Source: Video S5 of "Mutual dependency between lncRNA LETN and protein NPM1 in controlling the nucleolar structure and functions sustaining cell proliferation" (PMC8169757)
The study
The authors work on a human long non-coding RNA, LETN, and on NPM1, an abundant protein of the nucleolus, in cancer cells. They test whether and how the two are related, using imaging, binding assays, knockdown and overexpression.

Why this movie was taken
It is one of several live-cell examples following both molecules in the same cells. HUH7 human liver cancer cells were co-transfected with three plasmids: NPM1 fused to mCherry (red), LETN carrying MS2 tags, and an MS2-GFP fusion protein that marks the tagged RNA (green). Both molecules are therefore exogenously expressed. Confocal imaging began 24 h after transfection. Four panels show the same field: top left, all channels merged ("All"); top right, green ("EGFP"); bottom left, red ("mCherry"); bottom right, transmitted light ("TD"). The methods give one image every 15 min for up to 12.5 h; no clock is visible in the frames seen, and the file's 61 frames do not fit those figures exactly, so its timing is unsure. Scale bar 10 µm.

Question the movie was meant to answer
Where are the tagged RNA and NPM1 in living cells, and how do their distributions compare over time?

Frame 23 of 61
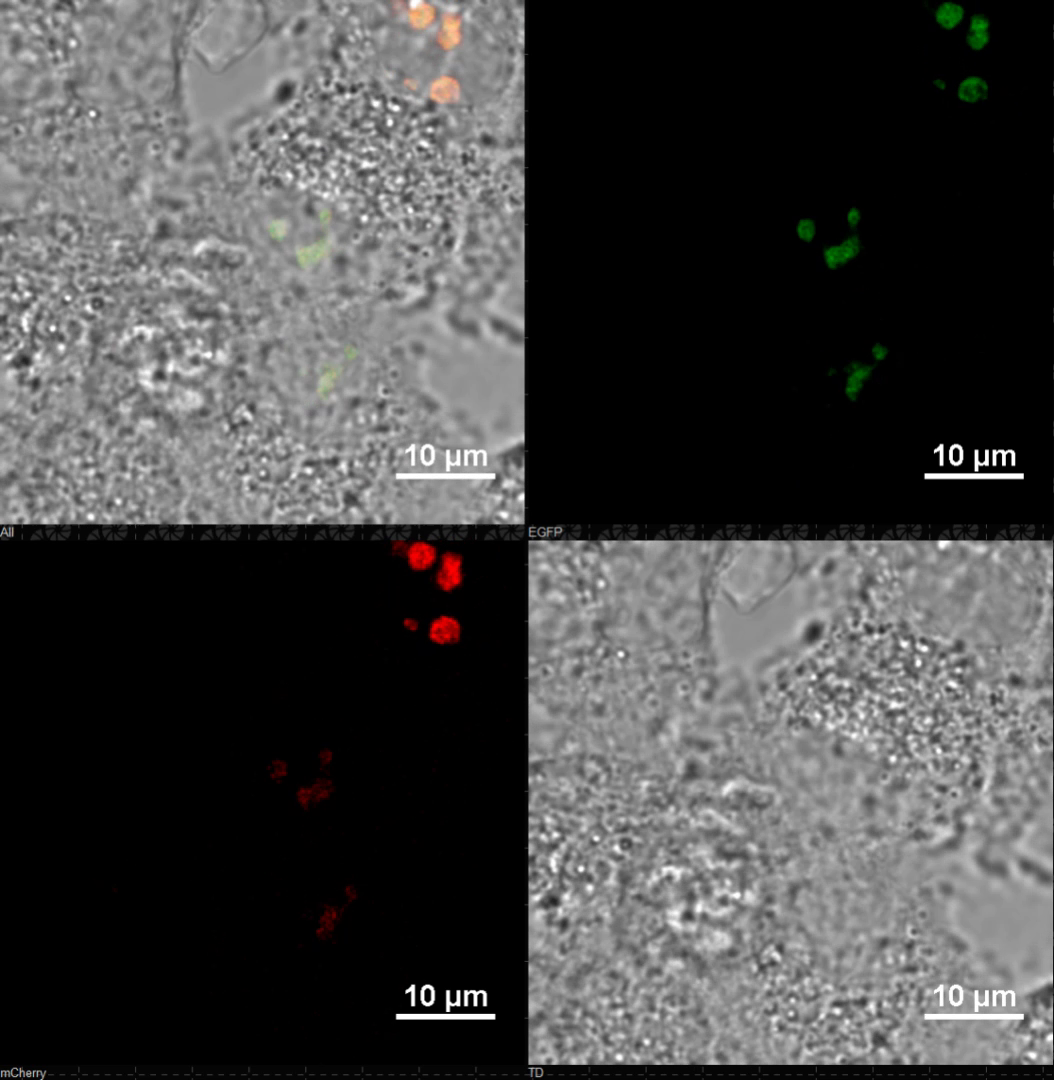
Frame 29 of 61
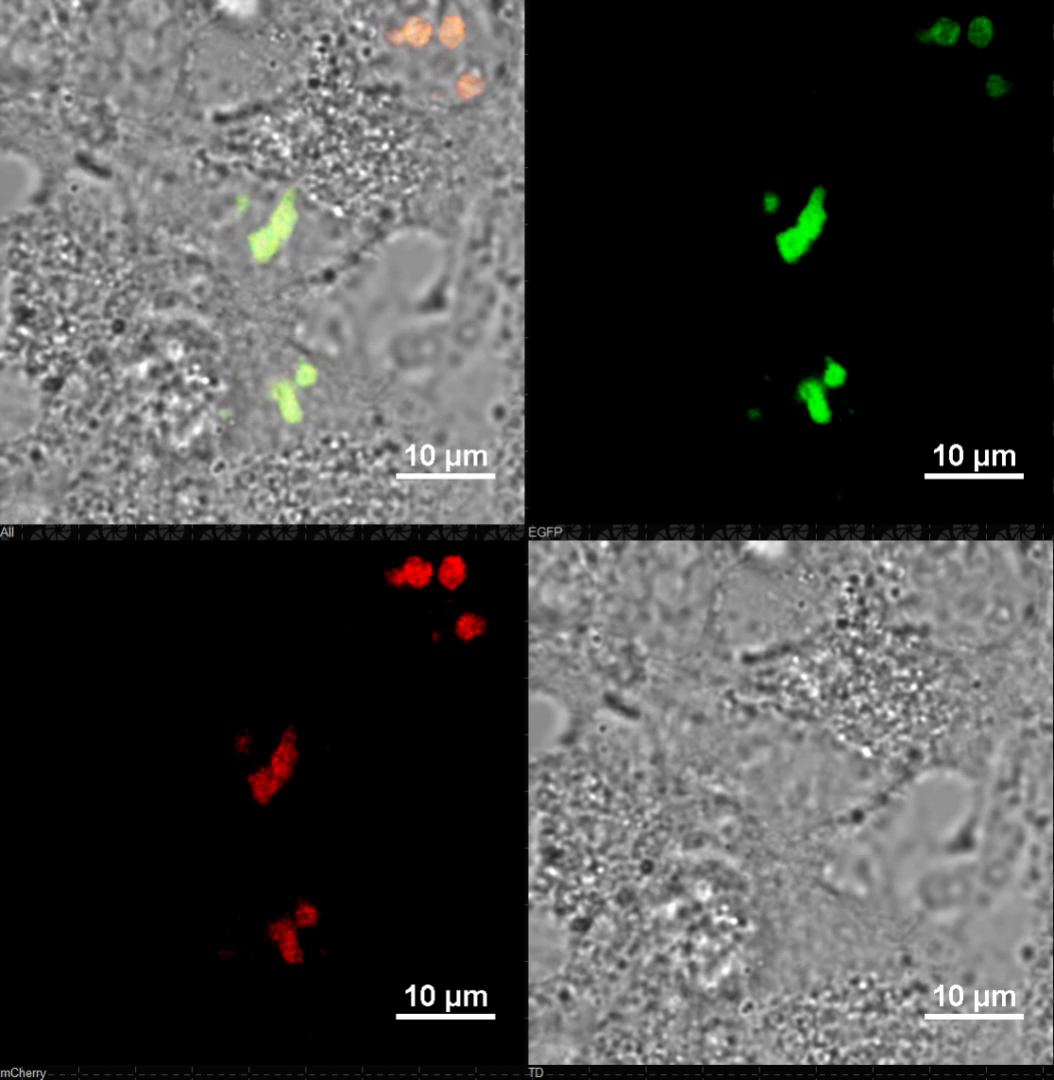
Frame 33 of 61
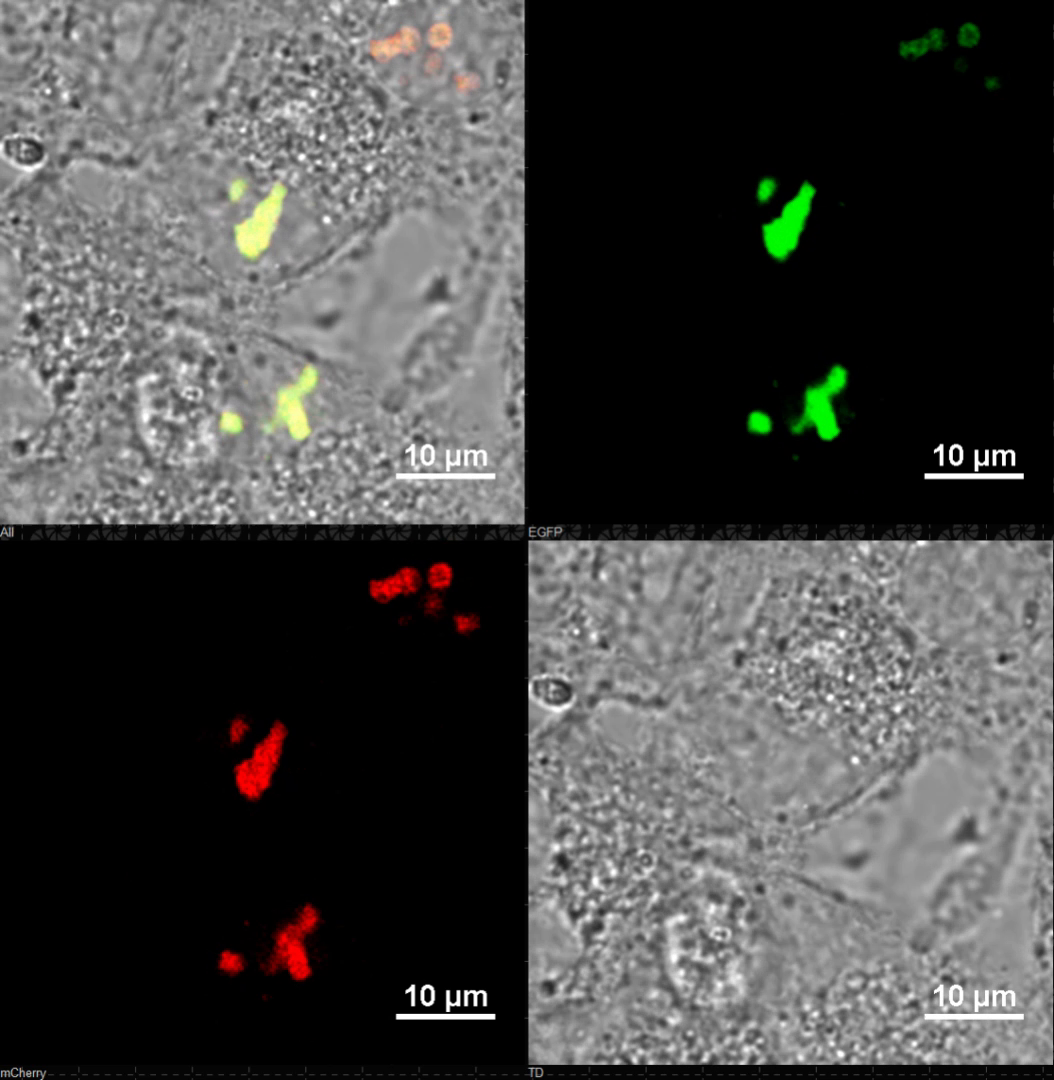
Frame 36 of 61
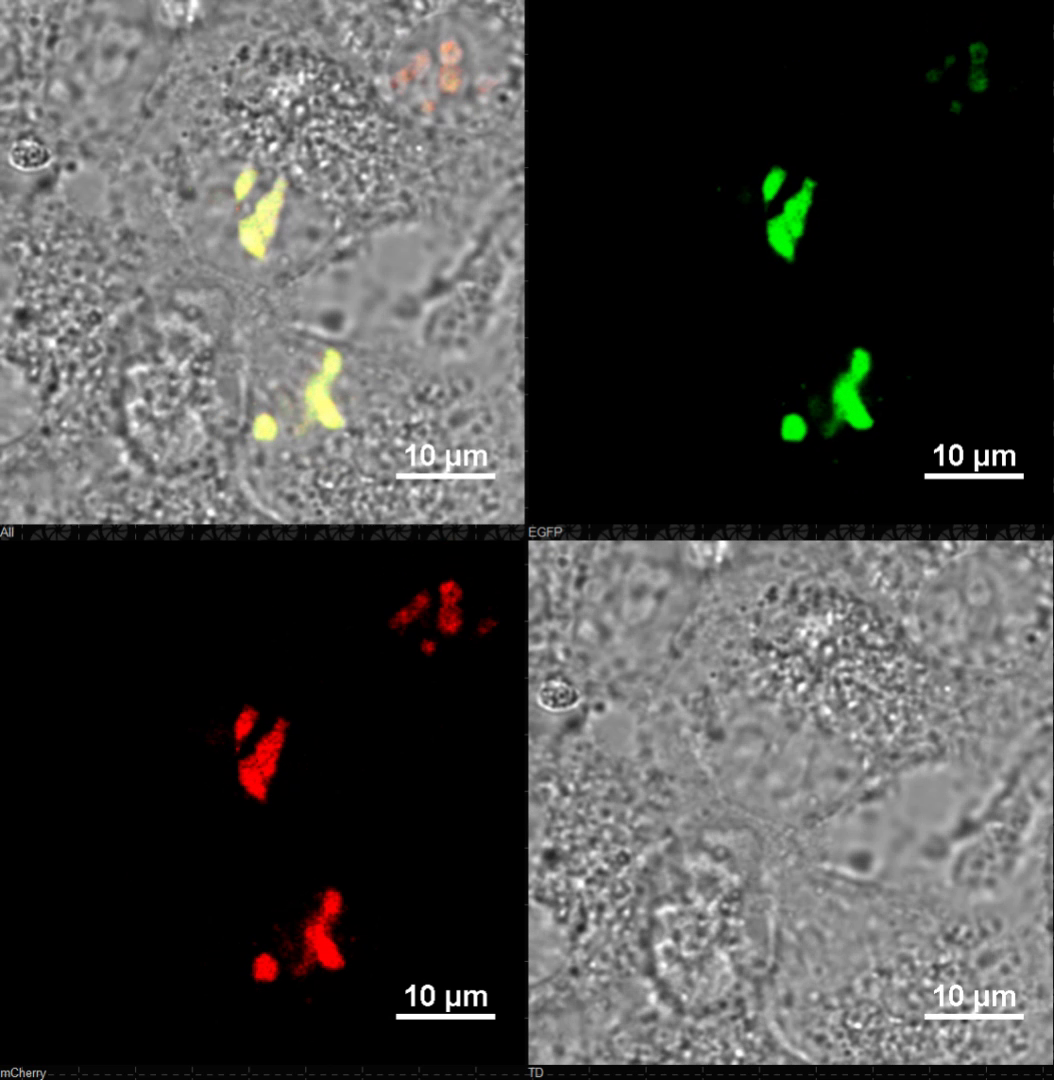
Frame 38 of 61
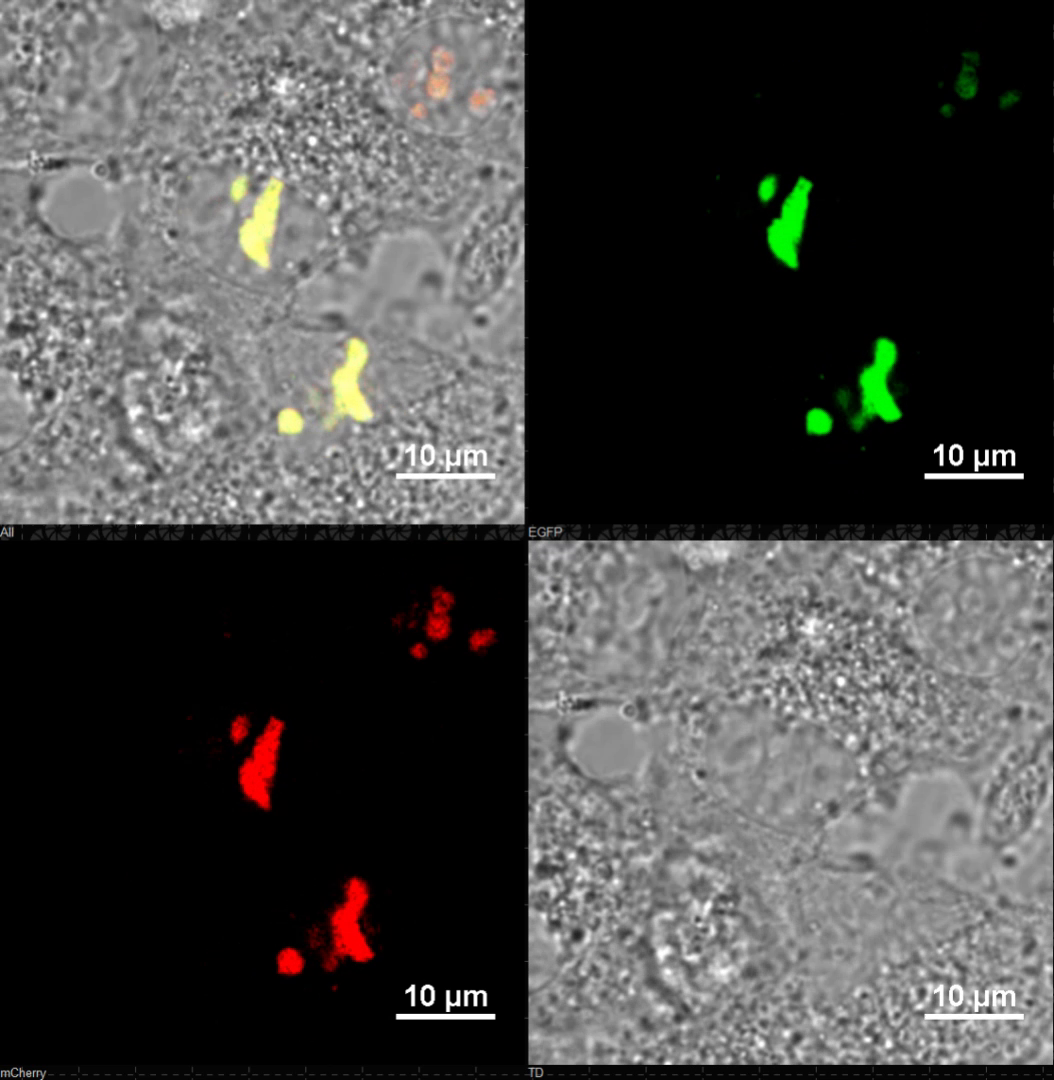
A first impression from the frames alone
MS2-GFP overshoots NPM1 in both sisters after mitosis, then the ratio returns to about the mother's value. Seen: both markers return at about the same time, but the displayed MS2-GFP/NPM1 ratio climbs to about 1.7-1.9 in both daughters around frames 26-27. It falls to about 1 by frame 37 and about 0.8 at the end; the mother held 0.8-0.9. The neighbour stays near one third until it is lost. The rise precedes clipping and the sisters behave alike, so unequal plasmid inheritance alone is a poor explanation. Inference: RNA or coat protein may reload before NPM1, plasmid transcription may burst in early G1, or NPM1 synthesis may lag. The return toward the maternal ratio could reflect a limit on nucleolar composition, or simply a steady state of the two plasmids. Green fading during imaging could add to the late fall. One division only.

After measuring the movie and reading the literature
RNA reporter leads NPM1 after one division
In one of the two filmed divisions, the green reporter for a nucleolar RNA refilled both daughters' nucleoli ahead of red-tagged NPM1 and briefly doubled their ratio; in the other division the ratio started low and never overshot, so this is most likely reporter timing in single transfected cells and its cause is untested.

Limits first. One of two filmed divisions shows the effect. No coat-only, swapped-colour or transcription-block control was found, so the cause is untested. The available repeat came out against a general overshoot.

A dividing cell dismantles its nucleoli and rebuilds them in both daughters. In Video S5 NPM1-mCherry and MS2-GFP leave the displayed range as the mother rounds up and return in two sister nuclei about ten frames later. The first reader saw green overtake red during rebuilding, and that is correct. The ratio was about 0.9 in the mother, climbed in both sisters from about 1 at frame 18 to 1.9-2.0 at frames 26-27, reached 1.0 at frame 37 and ended near 0.8. Nothing was clipped at the peak. At the same red brightness the daughters' green was 110-112 against 40 in the mother. The neighbour stayed at 0.31 +/- 0.03. Across every frame of three interphase movies the ratio never exceeded 1.22 times its median; matched-red green reached 1.8 times only in the dimmest case.

The simplest description is delay: red resembles green 1.5 to about 3 frames earlier. Pooled daughter signal finally exceeds the mother's in this plane, hinting at new protein, and faint red lingers in the cytoplasm when green hardly does. Separate plasmids, slow mCherry maturation and earlier RNA loading are all compatible. Red counts only tagged NPM1, so loading onto unlabelled endogenous NPM1 would be unseen.

Video S1, the other division, uses the same constructs and is unclipped in the dividing cell. Its daughters began at 0.51-0.65 and peaked at 0.99 and 1.04, against 1.03 +/- 0.04 in the mother; the lag was 0 and -5 minutes. The overshoot is therefore not a regular step, and maturation alone cannot explain both. One caution runs the other way: Fig. S13b at 6:45 shows green spots while red is diffuse, and S1 lacks a two-colour reference cell.

Free coat protein is not an easy answer either, since with truncated NPM1 the green does not concentrate in nucleoli (Fig. 6f, g). A nucleolar set ratio is weak: two S3 cells kept about 0.5 and 0.9, and S1 sisters ended at 0.71 and 0.97.

The paper calls the pair 'perfectly synchronized', from S1 snapshots and Pearson values. For S1 timing that holds within these measurements. In S5 it holds for appearance but not for proportion. The finding is a modest caveat about one lineage in a two-reporter overexpression assay.

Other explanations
1. RNA or RNA-coat complex reloads before NPM1 (about 15-20%). For: faint cytoplasmic red persists f14-20 with almost no cytoplasmic green; Fig. S13b at 6:45 in the S1 division shows green nuclear spots while red looks diffuse, which goes against reading S1 as 'red first'; with truncated NPM1 the green does not concentrate in nucleoli (Fig. 6f, g), so nucleolar green is not simply free coat protein. Against: S5 signals return within a frame or so of each other, the ratio keeps rising about 9 frames later, S1 measures no lag.
2. Early-G1 burst of tagged RNA or coat protein (about 10%). For: steep green rise in both sisters. Against: absent in S1; hyperactive post-mitotic transcription is known for chromosomal genes (abstract only); no transcription measured.
3. Compositional limit (about 5%). Against: checks.
4. Display, clipping, black level, focus (about 5%). Against: 0% clipping at peak, slope and matched-red tests, stable neighbour, interphase null. Single plane remains a limit.
5. Green bleaching cannot cause the rise; neighbour and S3/S4 ratios are flat, so at most a small part of the late fall.
6. Unequal plasmid inheritance alone: sisters track each other in S5.

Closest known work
Nearest opened: PMC8169757 (source; passages and figures): same movies, claims synchrony, no ratio. PMC4032110 (opened in passages): GFP-B23/NPM1 followed live through division, Ki-67-dependent perichromosomal layer; no RNA partner or ratio. PMC12350768 (opened in passages): sfGFP/mCherry ratio reports protein age because mCherry matures more slowly; one tag rather than two molecules. Abstracts only: PMC9827546 (transient hyperactive transcription after mitosis), PMC6913125 (free coat-protein background). Left as new: a measured, non-repeating MS2-GFP/NPM1-mCherry ratio excursion in one division. Six searches (with one topic each) found no report of it.

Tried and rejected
Frame-wise rescaling, black offset, display curve, clipping, duplicated frames and panel misregistration as causes of the S5 rise. In S1 about 50 images fill 240 frames, so one frame per image was used. Conservation of total-cell signal could not be tested: diffuse pixels sit below black level (mean red up to 0.25 in most frames, 0.81 at f6). Source-figure ratios were not measured because contrast differs from the movie. My first wording, that red 'leads' in S1, is withdrawn: the ratio starts low but the measured lag is about zero. A nuclear-localization signal on the coat protein was not stated in the passages read.

